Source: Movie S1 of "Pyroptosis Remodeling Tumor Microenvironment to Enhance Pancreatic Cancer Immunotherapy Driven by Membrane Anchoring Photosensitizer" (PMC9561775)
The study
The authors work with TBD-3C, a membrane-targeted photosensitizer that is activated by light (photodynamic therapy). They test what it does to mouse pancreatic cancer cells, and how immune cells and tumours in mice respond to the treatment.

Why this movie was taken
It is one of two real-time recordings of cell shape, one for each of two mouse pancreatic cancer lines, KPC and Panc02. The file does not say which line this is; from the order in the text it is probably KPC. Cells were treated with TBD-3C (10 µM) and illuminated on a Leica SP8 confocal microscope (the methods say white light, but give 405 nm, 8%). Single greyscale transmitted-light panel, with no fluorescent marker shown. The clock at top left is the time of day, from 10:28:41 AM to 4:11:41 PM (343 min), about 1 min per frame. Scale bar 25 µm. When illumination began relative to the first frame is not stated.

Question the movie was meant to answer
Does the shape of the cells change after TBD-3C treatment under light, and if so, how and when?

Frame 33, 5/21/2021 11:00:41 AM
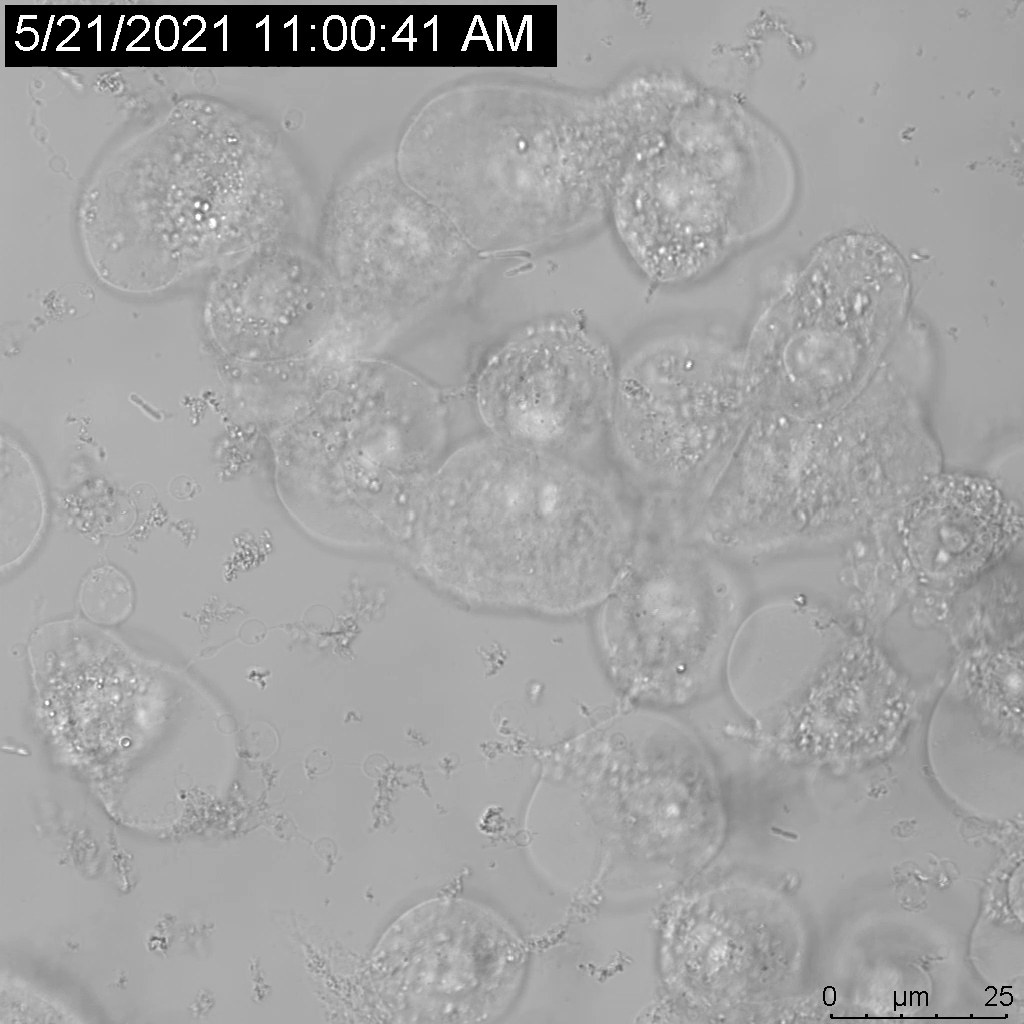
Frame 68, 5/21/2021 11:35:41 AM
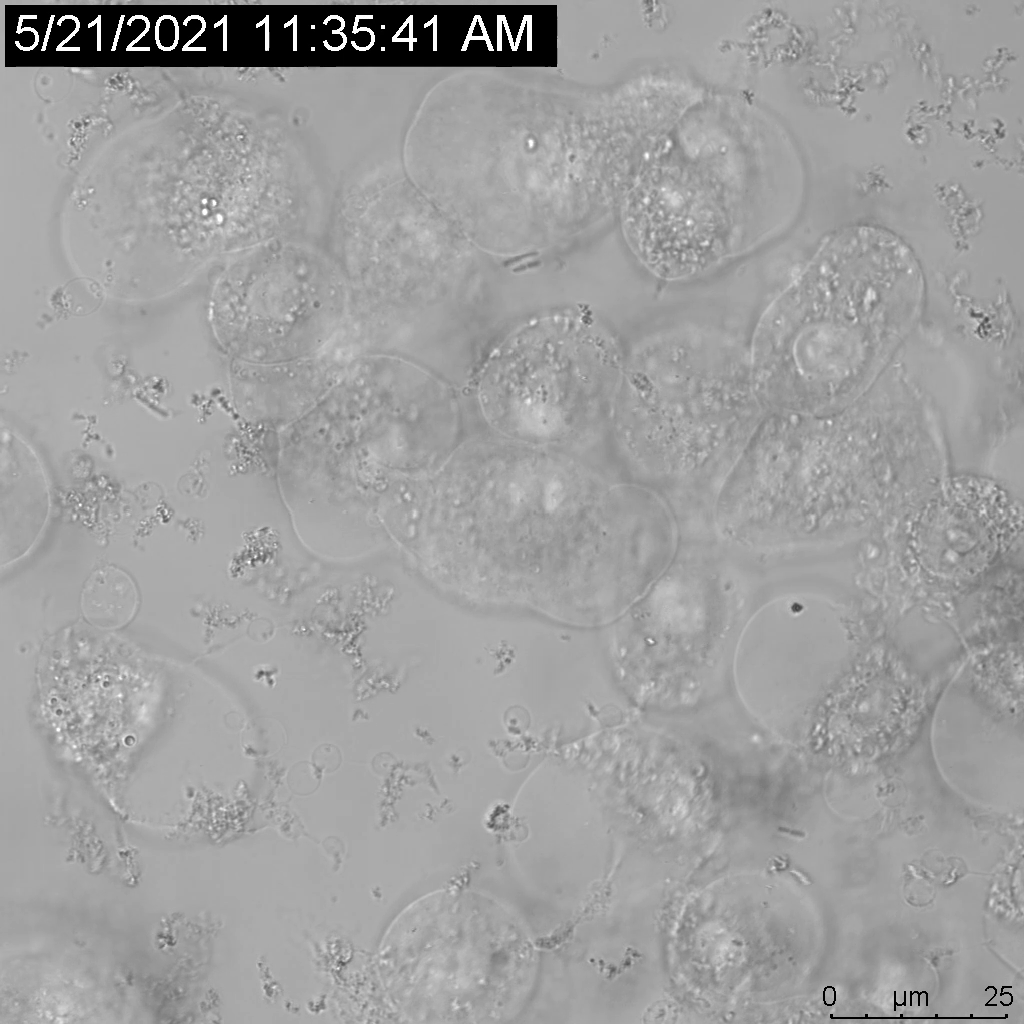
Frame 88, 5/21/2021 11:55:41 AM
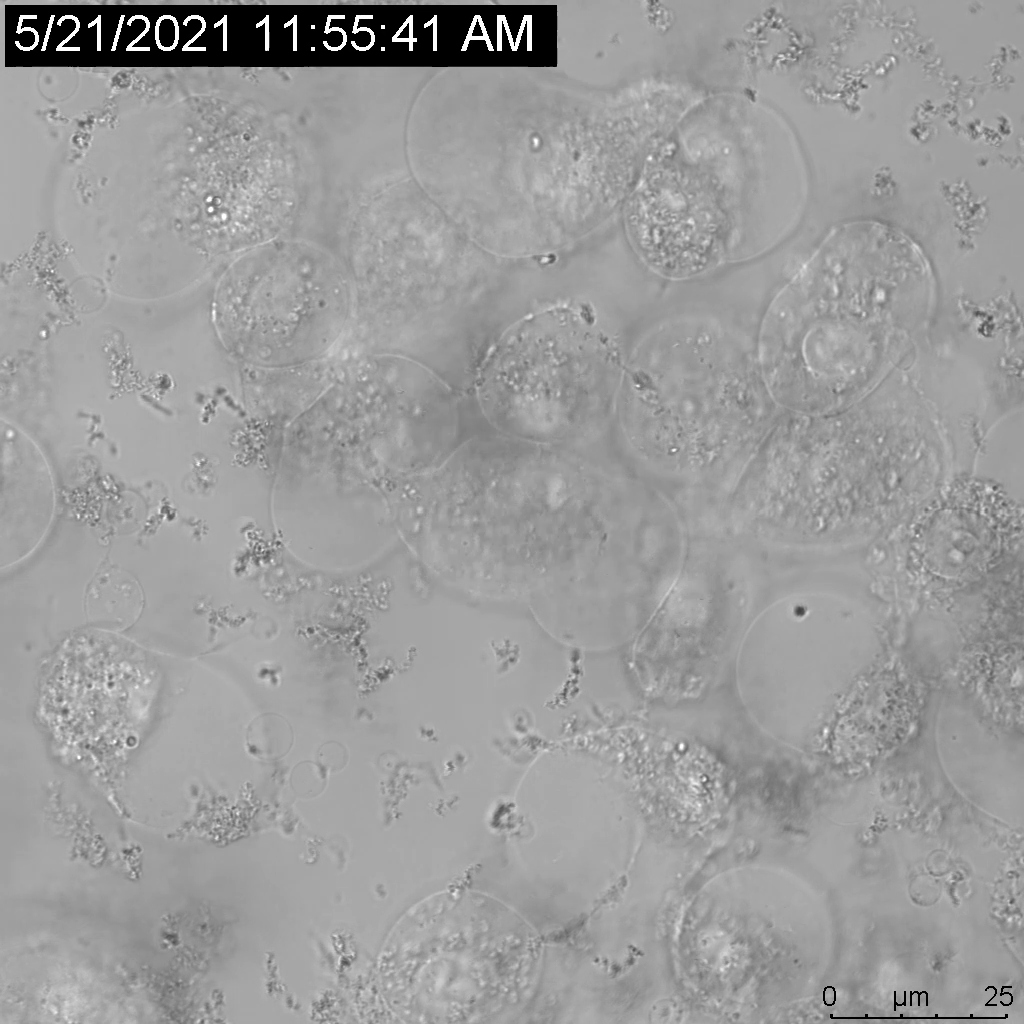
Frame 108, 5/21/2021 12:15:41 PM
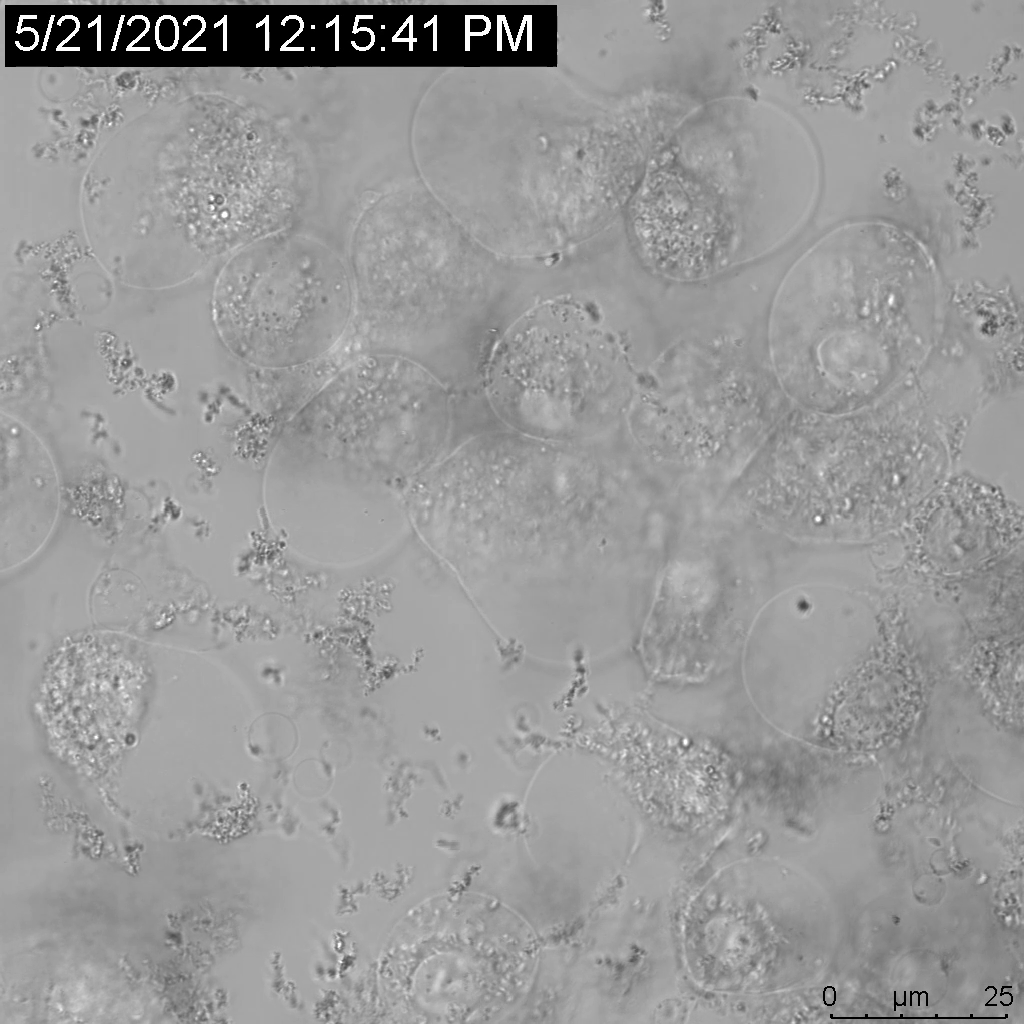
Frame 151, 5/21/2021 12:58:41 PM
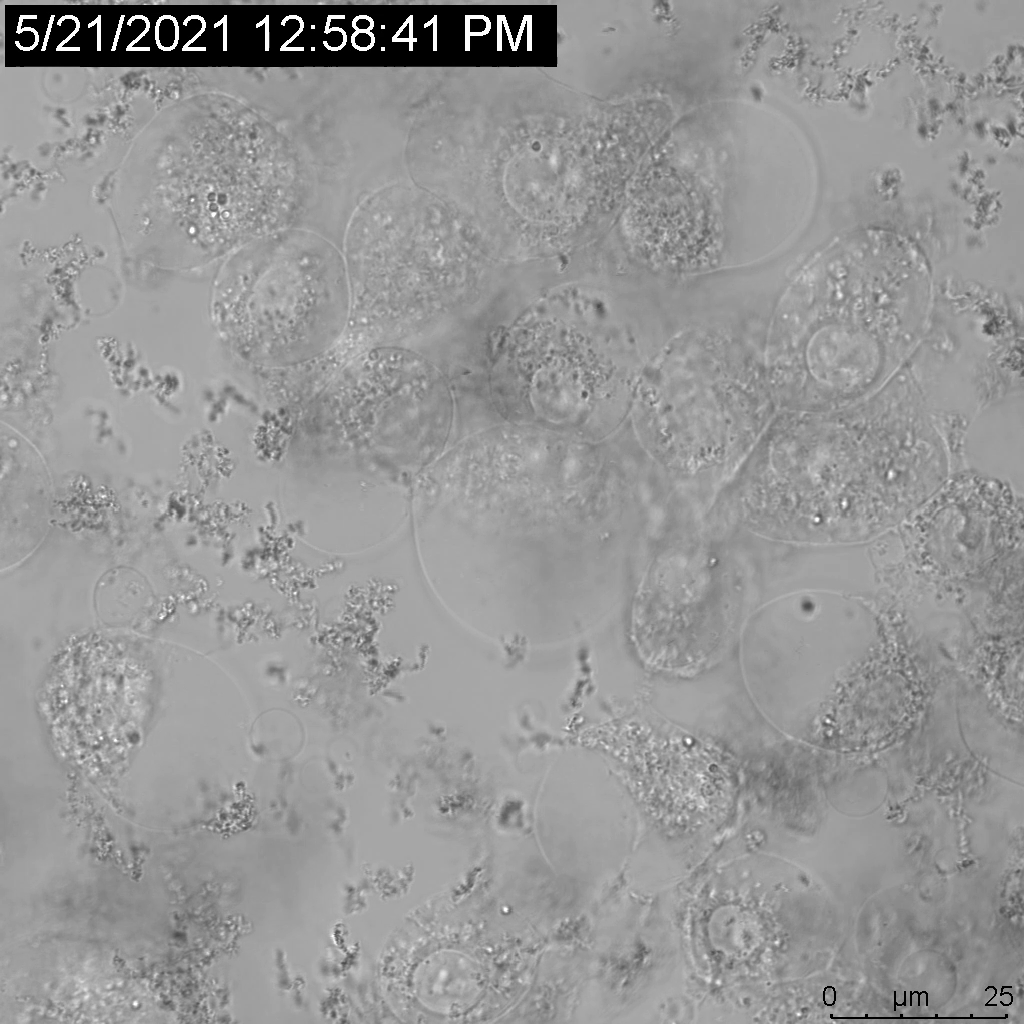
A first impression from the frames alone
Whole-cell swelling and clear ballooning are separated by about 45 minutes in one cell. Seen: this cell rounds and enlarges with its neighbours by 10:47, its granules filling the whole profile, but a granule-free balloon appears only from about 11:22 and then grows to one of the largest in the field. Neighbours seem to do both together. Inference: water entry and loss of membrane-cortex attachment are separate steps, and this cell kept its cortex anchored under swelling until a later failure. Lower drug load, better ezrin-type linkage, repair or support from surrounding cells could explain it. It is a natural experiment inside one field.

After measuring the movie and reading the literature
Dying cell swells first, balloons half-hour later
After light treatment, one cancer cell out of seven that were measured swelled quickly but grew its large clear balloon only about half an hour later, from one spot on its edge, and the balloon then shifted around the cell.

The limits come first. The delayed balloon is one cell of seven measured. No focus stack, membrane or actin label, or drug signal exists here, so neither membrane-cortex detachment nor the cause of the delay can be tested.

A cell poisoned through its surface can take in water without losing its membrane's grip on the actin cortex. The first reader proposed that one cell in the island shows these steps apart. The timing in that cell holds. It swells quickly between frames 10 and 20 and slowly afterwards, from about 470 to 638 µm² by frame 50, with granules up to the edge. A thin clear lens appears at the right margin at frames 46-50 and lifts off at 51-55, 30-35 min after the fast swelling and about 40 min after the first neighbours' balloons at frames 12-16. No focus jump falls in that window.

The balloon then shifts. Lift-off is at frames 51-54 on the right, about 83 at the bottom and 99-103 at the lower left, while the right side, highest at frame 82, sinks back. A kink separates lifted from unlifted margin, and a faint line runs inward from it. Peeling from a cortex would look like this, but so in part would fluid moving within a lobe already free: profile area is flat from frame 80 to 110. The movement is not a clean wave. At 40-55° the margin drifts gradually, and the kink's speed varies about fivefold.

Counting weakens the contrast with neighbours. Five of seven cells have clear lobes early, but three of those five expand again late, one grows steadily and one does not. The seventh cell cannot be timed because of focus jumps. Onset shifting along the edge is found in two of seven, the target and its left neighbour. The target also had small smooth lobes at frames 13-17 that refilled with granules, so its membrane was not simply anchored until the late event. A late phase shared by some neighbours explains the timing as well as drug load or ezrin would. The second movie shows no clear repeat by eye.

The paper reports swelling and bubbles together. Figure S2 shows swelling before a bubble without comment. Separate swelling and blebbing, and blebs growing by progressive detachment, are already known, the nearest being PMC3513597 and PMC5709380. This is a further example of a known rule. What remains as new is a slow, shifting lift-off in two cells, and labels with focus stacks would be needed to say what it is.

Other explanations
1. A balloon already present above or below the plane and only later in view (about 20%): for, single plane, rounded cells, pale lobes at 14-17; against, starts as a thin lens at one margin with no focus jump at 46-60 and grows continuously about 6.5 µm outward. Not excluded. 2. Shrinkage of the granular body: contributes, since area is flat from frame 80 to 110 (836 to 853 µm²) while the clear share rises from 7% to 32%; does not explain the outward start. 3. Overlap by a neighbour's balloon (under 5%): the outline is continuous with the target's margin. 4. Lower drug load, ezrin-type linkage, repair, neighbour support: untested, no channel for any. 5. A shared second phase (continued light, evaporation, renewed damage): compatible with late expansion in 3 of 6 neighbours; cause untested, light schedule not stated. 6. Shifting of fluid within an already detached lobe, not new peeling, for the late travel: flat area and sinking right side fit it; the kink fits peeling. Both may act.

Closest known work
Nearest: PMC3513597 (opened, passages), review: blebbing needs cytoskeletal disruption plus volume increase; swelling to double volume with ouabain gives no blebs; force to pull membrane off falls by over 95% after 30 min ATP depletion, when blebs form. Same separability and similar time scale; different insult. PMC5709380 (opened): model and experiment on blebs growing by progressive membrane-cortex detachment; same mechanism as proposed, not dying photo-treated cells. PMC4255193 (opened): ezrin/adhesion, not volume, sets osmotic blebbing. PMC6294780 (opened): pyroptotic macrophages swell about 13 min before rupture, balloons come with rupture. PMC3758302 (opened): states swelling and blebbing are distinct in neurons. PMC8293990 (opened): cytoskeleton stabilisation lessens pyroptotic swelling and blebbing. Left as new: only the description of a slow lobe whose lift-off shifts along the edge over about 50 min in a photosensitizer-treated cell (2 of 7 cells); searches 22, 26, 27, 33, 35 gave no direct match in titles and openings, which is a weak negative.

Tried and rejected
View_frames at gain 1.6 saturated to white. Texture threshold as onset clock: too late, rim excluded. Drift/focus as cause of the start: no jump at 46-60. 'Neighbours do both together' as a rule: 3 of 5 early-ballooning cells expand again late. 'No early separation in the target': small smooth lobes at 13-17. A moving front as a general feature: only 2 of 7. Uniform front speed: kink speed varies about fivefold. Same lag in Movie S2: not seen by eye.

